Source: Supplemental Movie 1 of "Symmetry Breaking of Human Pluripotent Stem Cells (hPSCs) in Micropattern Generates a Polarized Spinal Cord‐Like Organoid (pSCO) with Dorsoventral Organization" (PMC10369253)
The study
The authors grow human embryonic stem cells (H9) as colonies confined to Matrigel-coated adhesive circles printed on glass coverslips. They treat them with SB431542 (10 µM) and CHIR99021 (3 µM), a caudal neural induction protocol, and ask how confined colonies develop before they are detached and grown as 3D organoids.

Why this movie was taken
It is part of the basic description of treated colonies on the standard circles (350 µm diameter). It is label-free bright-field time-lapse from a microscope inside the incubator (4x objective), so grey level shows only how light passes through the cells; there is no fluorescent marker. Two panels side by side each show one colony; no label distinguishes them, and they are probably two examples of the same condition. The matching figure places the imaging on the third day of treatment. Printed text: frame interval 1 h, recording 27 h, video duration 3 s. There is no running clock. The file's first and last frames look alike, so the sequence may repeat. The black scale bars carry no value (100 µm in the matching figure).

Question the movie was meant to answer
Does the form of a confined colony change during this period of treatment, and if so, where and how?

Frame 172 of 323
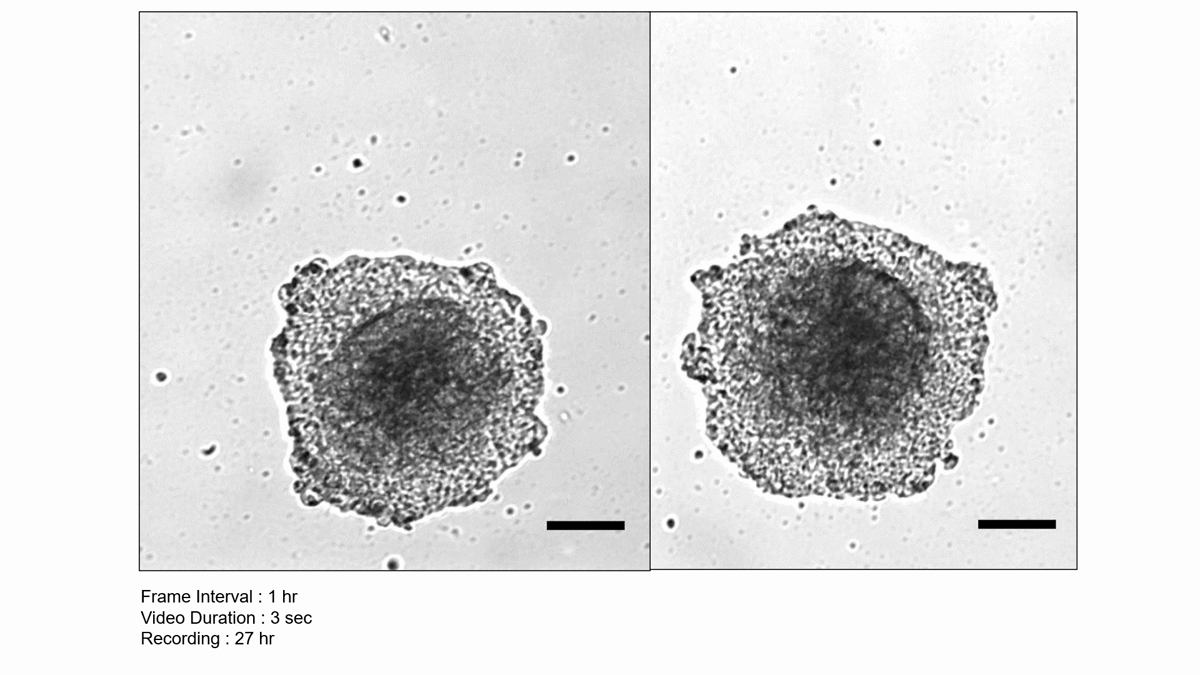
Each colony is a sheet of human embryonic stem cells held on an adhesive Matrigel island. Such cells normally form a cohesive epithelium, joined by E-cadherin and anchored to matrix through integrins. SB431542 blocks Activin/Nodal/TGF-β receptors, removing a signal that supports pluripotency and mesendoderm, while CHIR99021 inhibits GSK3 and so stabilises β-catenin, mimicking Wnt. Together they are known to push cells toward caudal neural fates. Because dividing cells cannot easily spread past the island, they must crowd, pile up or bend the sheet; the movie asks whether and where that happens.

Here both colonies are already organised into a thick centre and a thinner margin. The centre blocks much more light, so its cells are probably taller, stacked or folded, or carry dead cells on top, whereas marginal cells transmit enough light to appear as individual grains. The centre ends abruptly along an arc on one side of each colony but fades gradually elsewhere, suggesting a step or fold in the tissue there; bright-field alone cannot separate folding from piling. The colonies are about 355 and 390 µm across if the bar is 100 µm, so they fill a 350 µm island and the right one slightly exceeds it. Knots of rounded cells bulge at the edge, perhaps crowded out or loosely attached. I take this as the start of the 27 h recording.

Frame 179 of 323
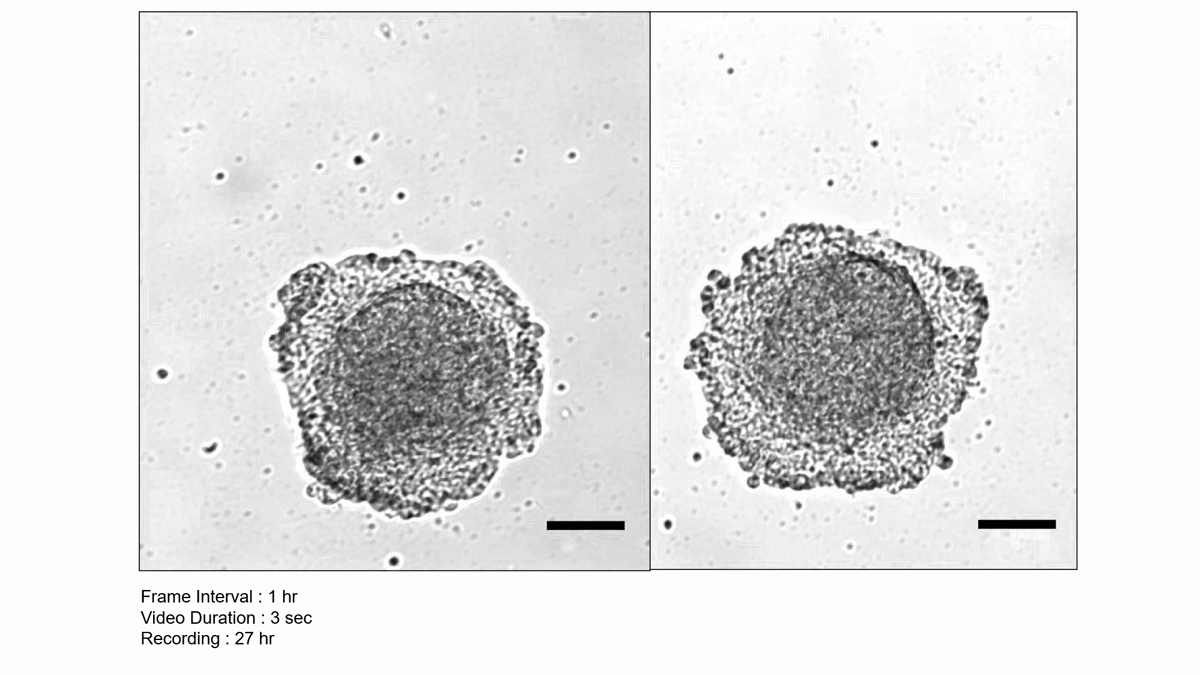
Both colonies now show two plain domains: a rounded, evenly grainy central disc and a looser rim. Their very dark cores disappear within the first of these two hours, and light passing through the core roughly doubles. Particles on the glass stay almost as sharp throughout, so refocusing is an unlikely explanation. Dead cells or debris lying on the centre may have been lost, or piled living cells may have flattened quickly. The whole field also shifts by about 4 µm in the same hour, so the dish may have been disturbed, which favours washing off over a sudden change inside the tissue, though neither is shown. Core darkness alone is therefore a poor measure of tissue thickness here.

The boundary that was a partial arc can now be followed around most of the disc, clearest on the side where it began. It may simply be uncovered, or the cells there may be steepening a step or fold between centre and margin. Contractile actomyosin in a crowded, well-joined epithelium could do this, though myosin is not visible. The right-hand colony also draws in, its projected area falling by roughly 8%, while the left changes about half as much. Rim cells stay rounded and knobbly, so the margin has not yet begun to spread.

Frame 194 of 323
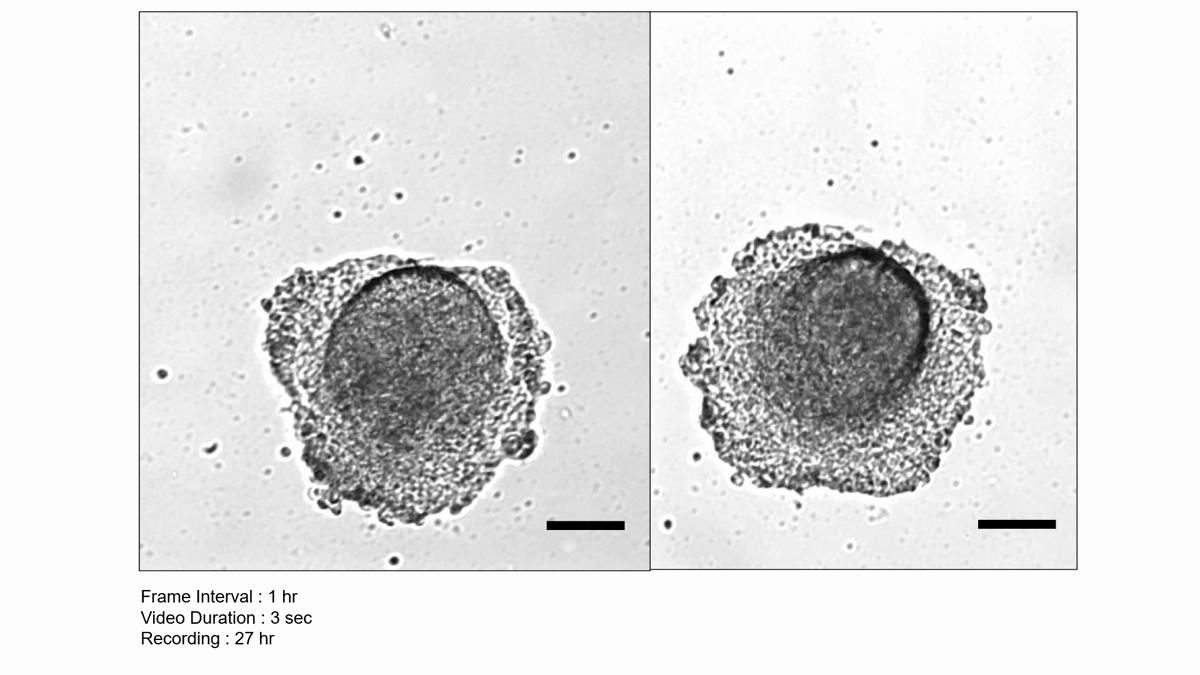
Both colonies are turning a nearly symmetrical disc-and-rim arrangement into a one-sided bend. A thin boundary thickens into a dense crescent along one arc, earlier and more strongly in the right colony, while the opposite side of the centre fades into the rim. Light there probably crosses steep or overlapping tissue, as if the central sheet were lifting and curling over its neighbours. In the right colony the dense centre also tightens towards the crescent. The outer margins move little, so this is internal rearrangement rather than wholesale retraction from the matrix. Neural epithelia elsewhere bend through apical actomyosin constriction and crowding; either could act here, though neither is visible, and local piling remains possible.

The crescent's gradual growth on one arc over about five hours favours real shape change over defocus. The centre also darkens again, but hour by hour, and more strongly in the right colony where the crescent is stronger. That makes it different from the dark cores lost in the first hour, and better explained by tissue that is thickening or overlapping than by material resting on top.

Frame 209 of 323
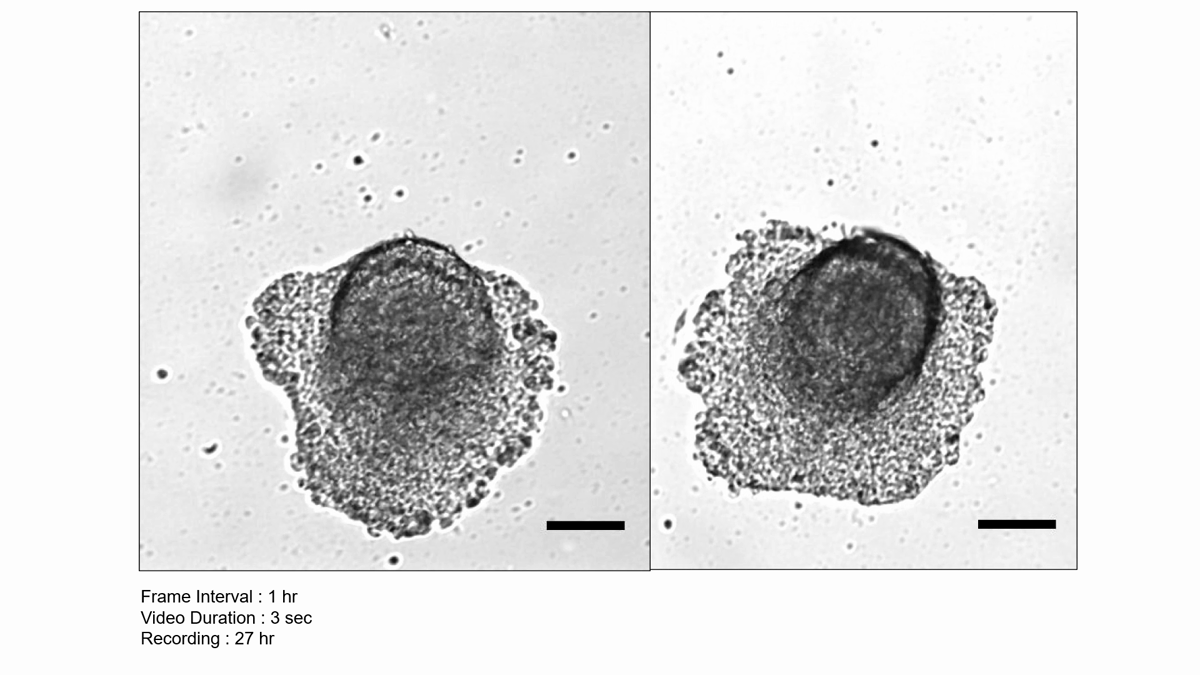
The central tissue in both colonies is now bulging toward one side, as a fold would if it rose and leaned over its neighbours. In the left colony the crescent advances across the narrow rim and then pushes past the old margin, about ten hours into the recording, as a smooth dome. A second arc separates inside it, lying within about 15 µm of where the margin was. That arc is therefore probably the edge of the attached sheet, seen through tissue that now overhangs it, although bright-field cannot show height or whether a cavity lies inside. The right colony's centre becomes a tighter, denser mound that reaches its nearest edge.

Opposite the bulge, the left centre thins optically into the rim, suggesting that cells are being drawn toward the fold. The rim elsewhere holds its ground or spreads slightly, so matrix adhesion probably persists there and anchors the bending sheet. Smooth, coherent advance favours epithelial bending over loose piling, with crowding and actomyosin tension as likely but unseen drivers. The rearrangement is no longer only internal, because the fold now reshapes the colony's outline.

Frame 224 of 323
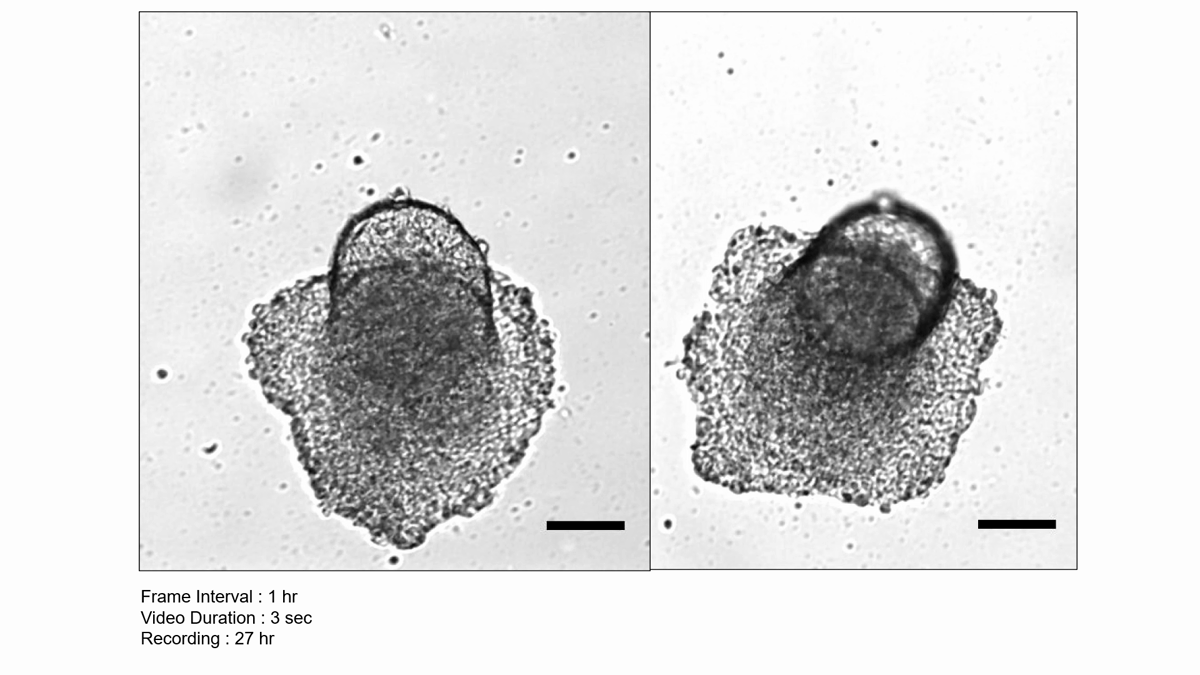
Both colonies are pushing the fold outward into a smooth, finger-like dome, roughly 45–50 µm further over about five hours if the bar is 100 µm, in small successive steps and without visible recoil. The tissue keeps an unbroken outline as it advances, so its cells probably remain joined as an epithelium.

The new tip transmits more light than the central disc. Either tissue there overhangs bare glass, while the darker disc marks where it overlaps the attached sheet, or the dome encloses fluid. Epithelia elsewhere inflate such lumens by pumping ions behind tight junctions; bright-field cannot show that here. The inner arc stays near the old margin while the outer one moves away, as expected if it is the attached sheet's edge lying under the overhang.

In the right colony the disc shrinks toward the dome, consistent with tissue being drawn into it or with the overlap changing. The rims lose some rounded knots, and the left margin directly opposite the fold creeps outward by about 25 µm, giving that colony a pointed rear. Marginal cells are therefore attached and probably spreading, and can hold the base while the fold grows.

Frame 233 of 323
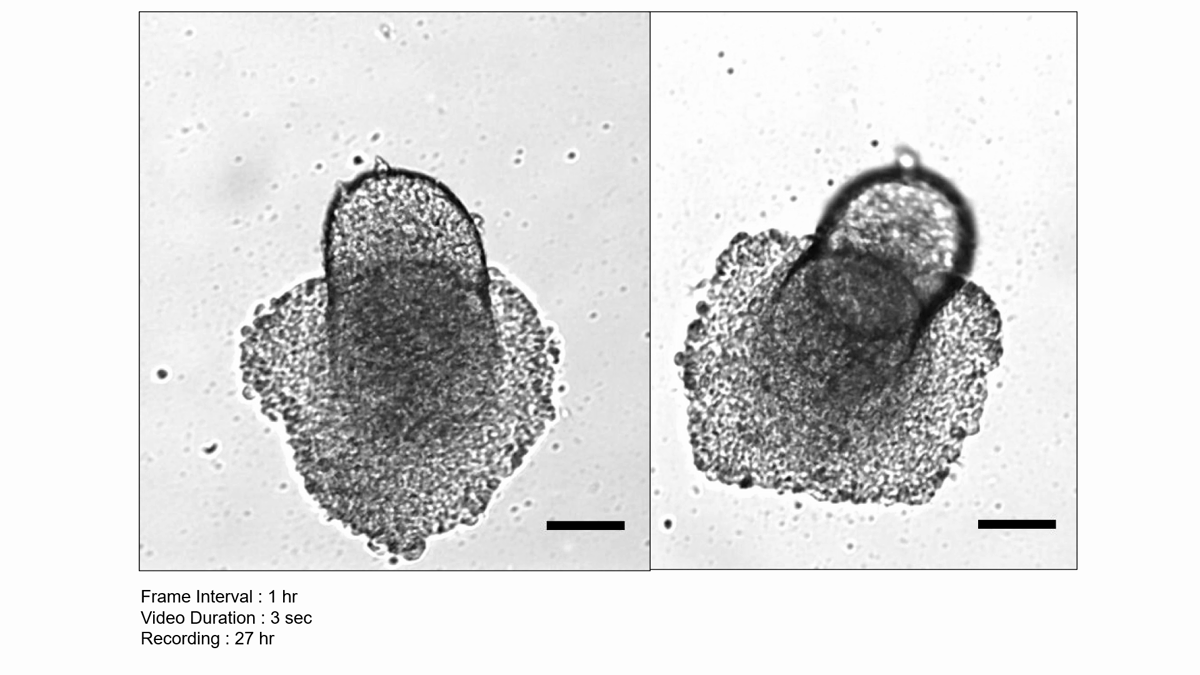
Both colonies are lengthening the fold while its neck stays about the same width. The tips advance a further 40–50 µm or so, the right one farther, if the bar is 100 µm, over three hours. Purely isotropic swelling would also widen the dome, so tissue is probably being fed in from the base. The steep flanks now reach farther back into the colony in support of this, as if more of the sheet is lifting and joining the fold. Crowding or sliding of the sheet could push it; fluid pressure may add to this but remains unseen.

The inner arc barely moves as the left tip advances, and the right rim's edge now shows through the dome, further support for an overhang above the attached sheet's edge. The right colony's dark oval keeps shrinking, probably as the overlap rearranges. The rims hold their outlines or spread slightly, consistent with continued attachment.

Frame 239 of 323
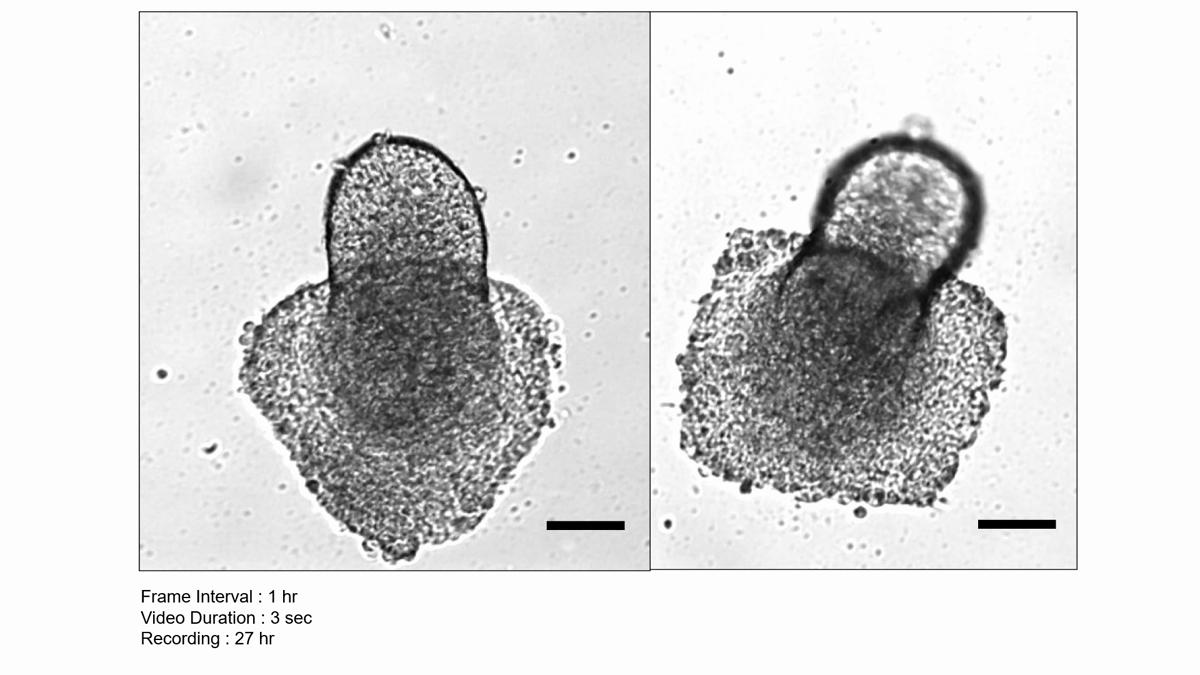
The folds in both colonies are still extending, and tissue seems to be fed in from the base. Each tip advances about another 40 µm if the bar is 100 µm, over perhaps two hours, at least as fast as before. Small knobs, probably rounded cells stuck to the surface, work as natural markers. In the left colony, one partway down the flank travels nearly as far as the tip, so the wall moves outward largely as a unit, with limited stretching of the cap.

The left fold keeps its width, while the right becomes slightly bulbous above a firm neck. Fluid pressure or uneven tension could add that swelling, though no lumen is resolved. The right tip is more out of focus, consistent with its rising off the glass.

The left flanks no longer reach as far back, so my idea of progressive lifting along them looks weaker; sliding or crowding from the dense, now rounder centre fits better. The right's dark oval merges into that centre, probably as overlaps rearrange. The rims stay anchored.

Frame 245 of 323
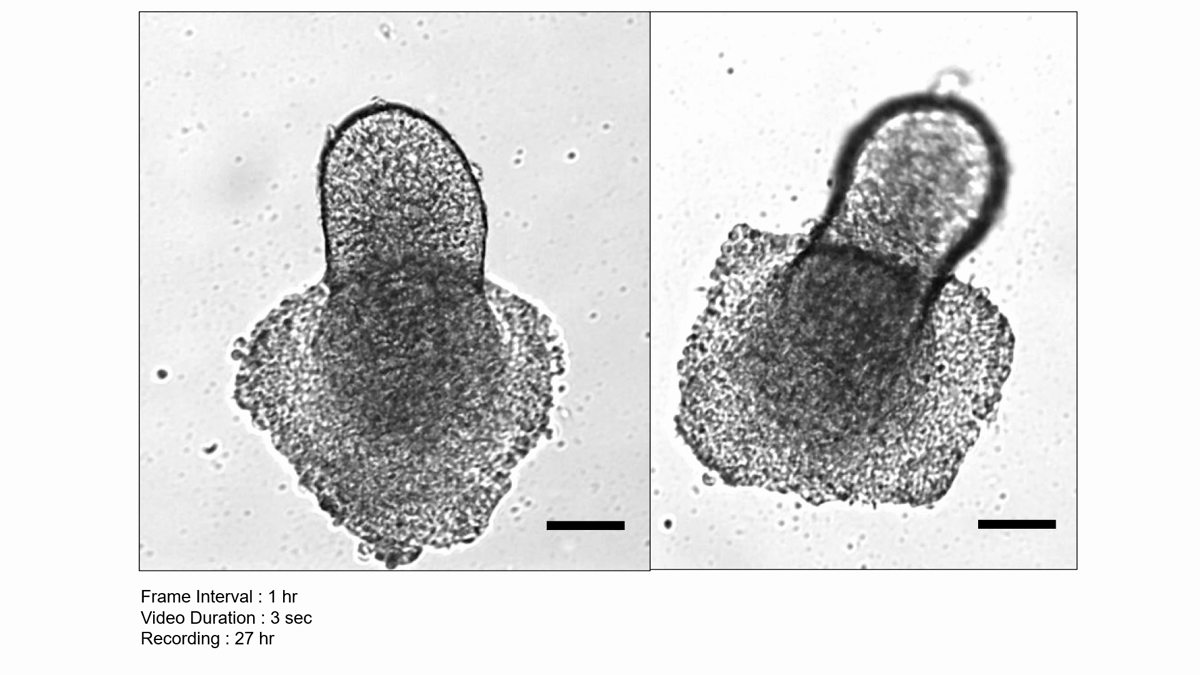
The folds keep extending with their bases held. Each tip advances roughly 45–65 µm, the right one farther, if the bar is 100 µm, over two hours. The left fold's free part lengthens by about a quarter in that time. Human pluripotent cells usually take most of a day to divide, so divisions within the fold cannot supply this alone. The whole colony's projected area, however, grows only about 3–4% per hour, which division across the colony could roughly match. Cells already crowded in the sheet are probably moving into the fold while division slowly replenishes the colony, perhaps helped by fluid pressure.

In the left colony, the knob on one flank travels only about two-thirds as far as the tip, while the knob on the other flank keeps pace. The wall is therefore extending unevenly: tissue between the lagging knob and the tip may be stretching or rearranging, or the fold is beginning to lean.

The right fold gains a longer stalk, sharply grained near its neck but blurred toward its bulbous tip, consistent with rising off the glass. Both rims hold or spread slightly, so their edges are not visibly reeling in to feed the fold. The dark central domain, ending at a sharp edge by the neck, is a likelier source, though bright-field cannot trace its cells.

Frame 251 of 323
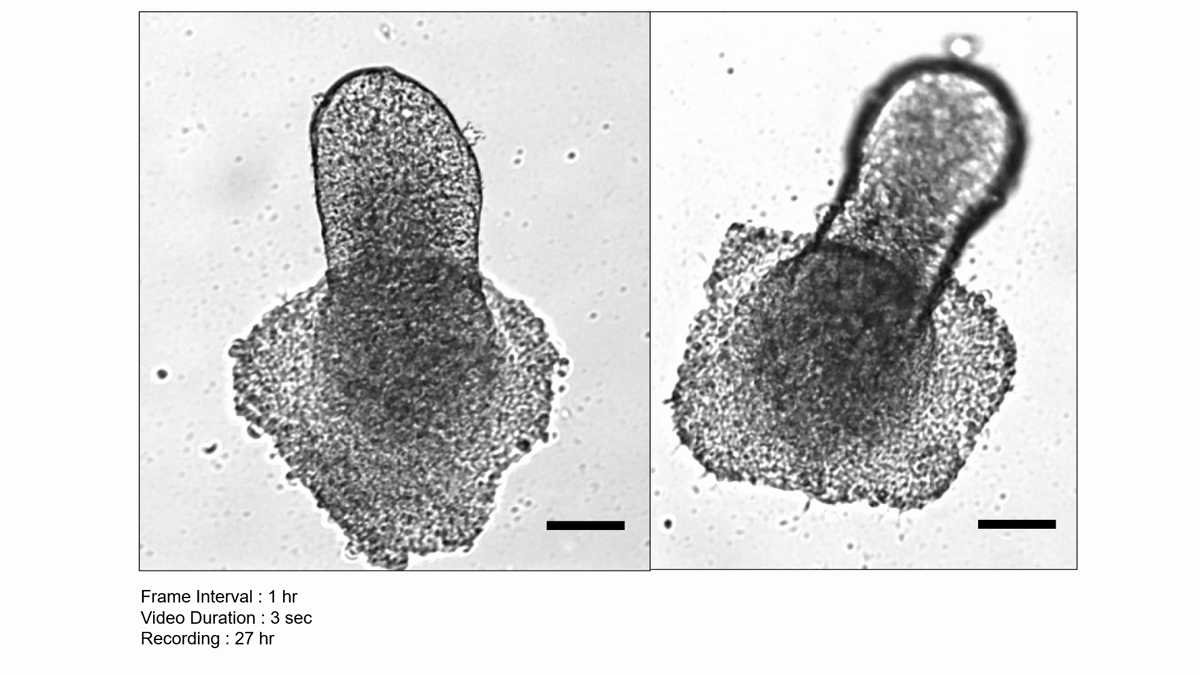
Both folds are now lengthening mainly by adding tissue near their bases, while the distal parts are carried outward. Each tip advances steadily, about 45–50 µm more over two hours if the bar is 100 µm. In the left colony, the knobs on both flanks now keep pace with the tip, so the tissue beyond them barely stretches. The lag on one flank two hours earlier has gone, so wall extension is not consistent over time along the fold.

In the right colony, the bulbous head keeps nearly the same width, about 210 µm, as its stalk grows longer. Simple inflation of the head cannot explain this; the crowded central sheet is probably sliding or being pushed through the neck, with cells perhaps rearranging along the fold's axis. The left stalk darkens above its base, consistent with denser or overlapping tissue entering there.

Both bases remain attached. The left margin opposite the fold broadens into a blunt, flat lobe, so cells there are probably still spreading. The right rim notches inward beside the neck, leaving a paler lobe, perhaps because tension is locally pulling marginal cells, but elsewhere its edge holds and carries fine spikes.

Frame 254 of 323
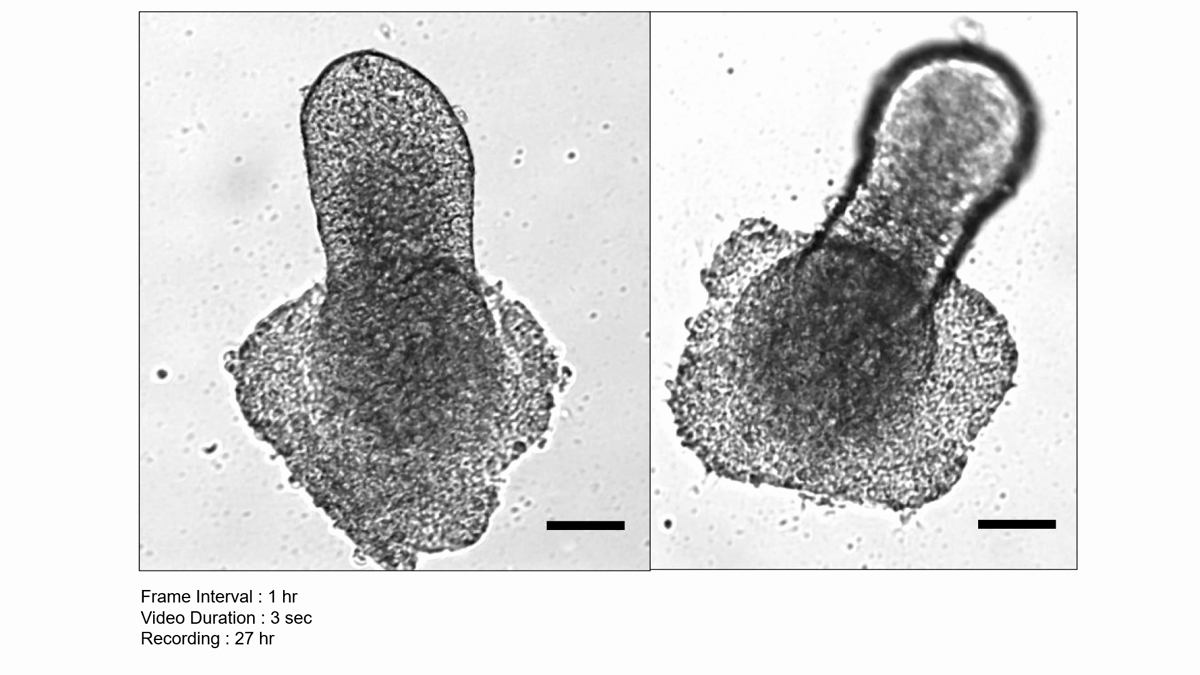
Both folds keep lengthening at about the same pace, their tips moving roughly 20–25 µm further if the bar is 100 µm, over perhaps one hour. The right fold now offers a better test of where length is added. A knob on its shoulder travels about as far as the tip, while one just above the neck moves only around two-thirds as far. The head is therefore carried outward nearly intact, while the stalk lengthens by stretching, cell rearrangement or tissue entering through the neck. The left fold's knobs also roughly follow its tip, but the fold leans slightly, so one flank may be extending a little faster.

The margin is less passive than my repeated "anchored" suggests. The right colony's angular lobe beside the neck rounds up and shifts toward the fold, probably as cells there lose matrix grip under tension or contract. In the left colony a pale seam sharpens between dense centre and rim on one side of the base, perhaps a thinning or steepening junction. Most of the rim still holds.

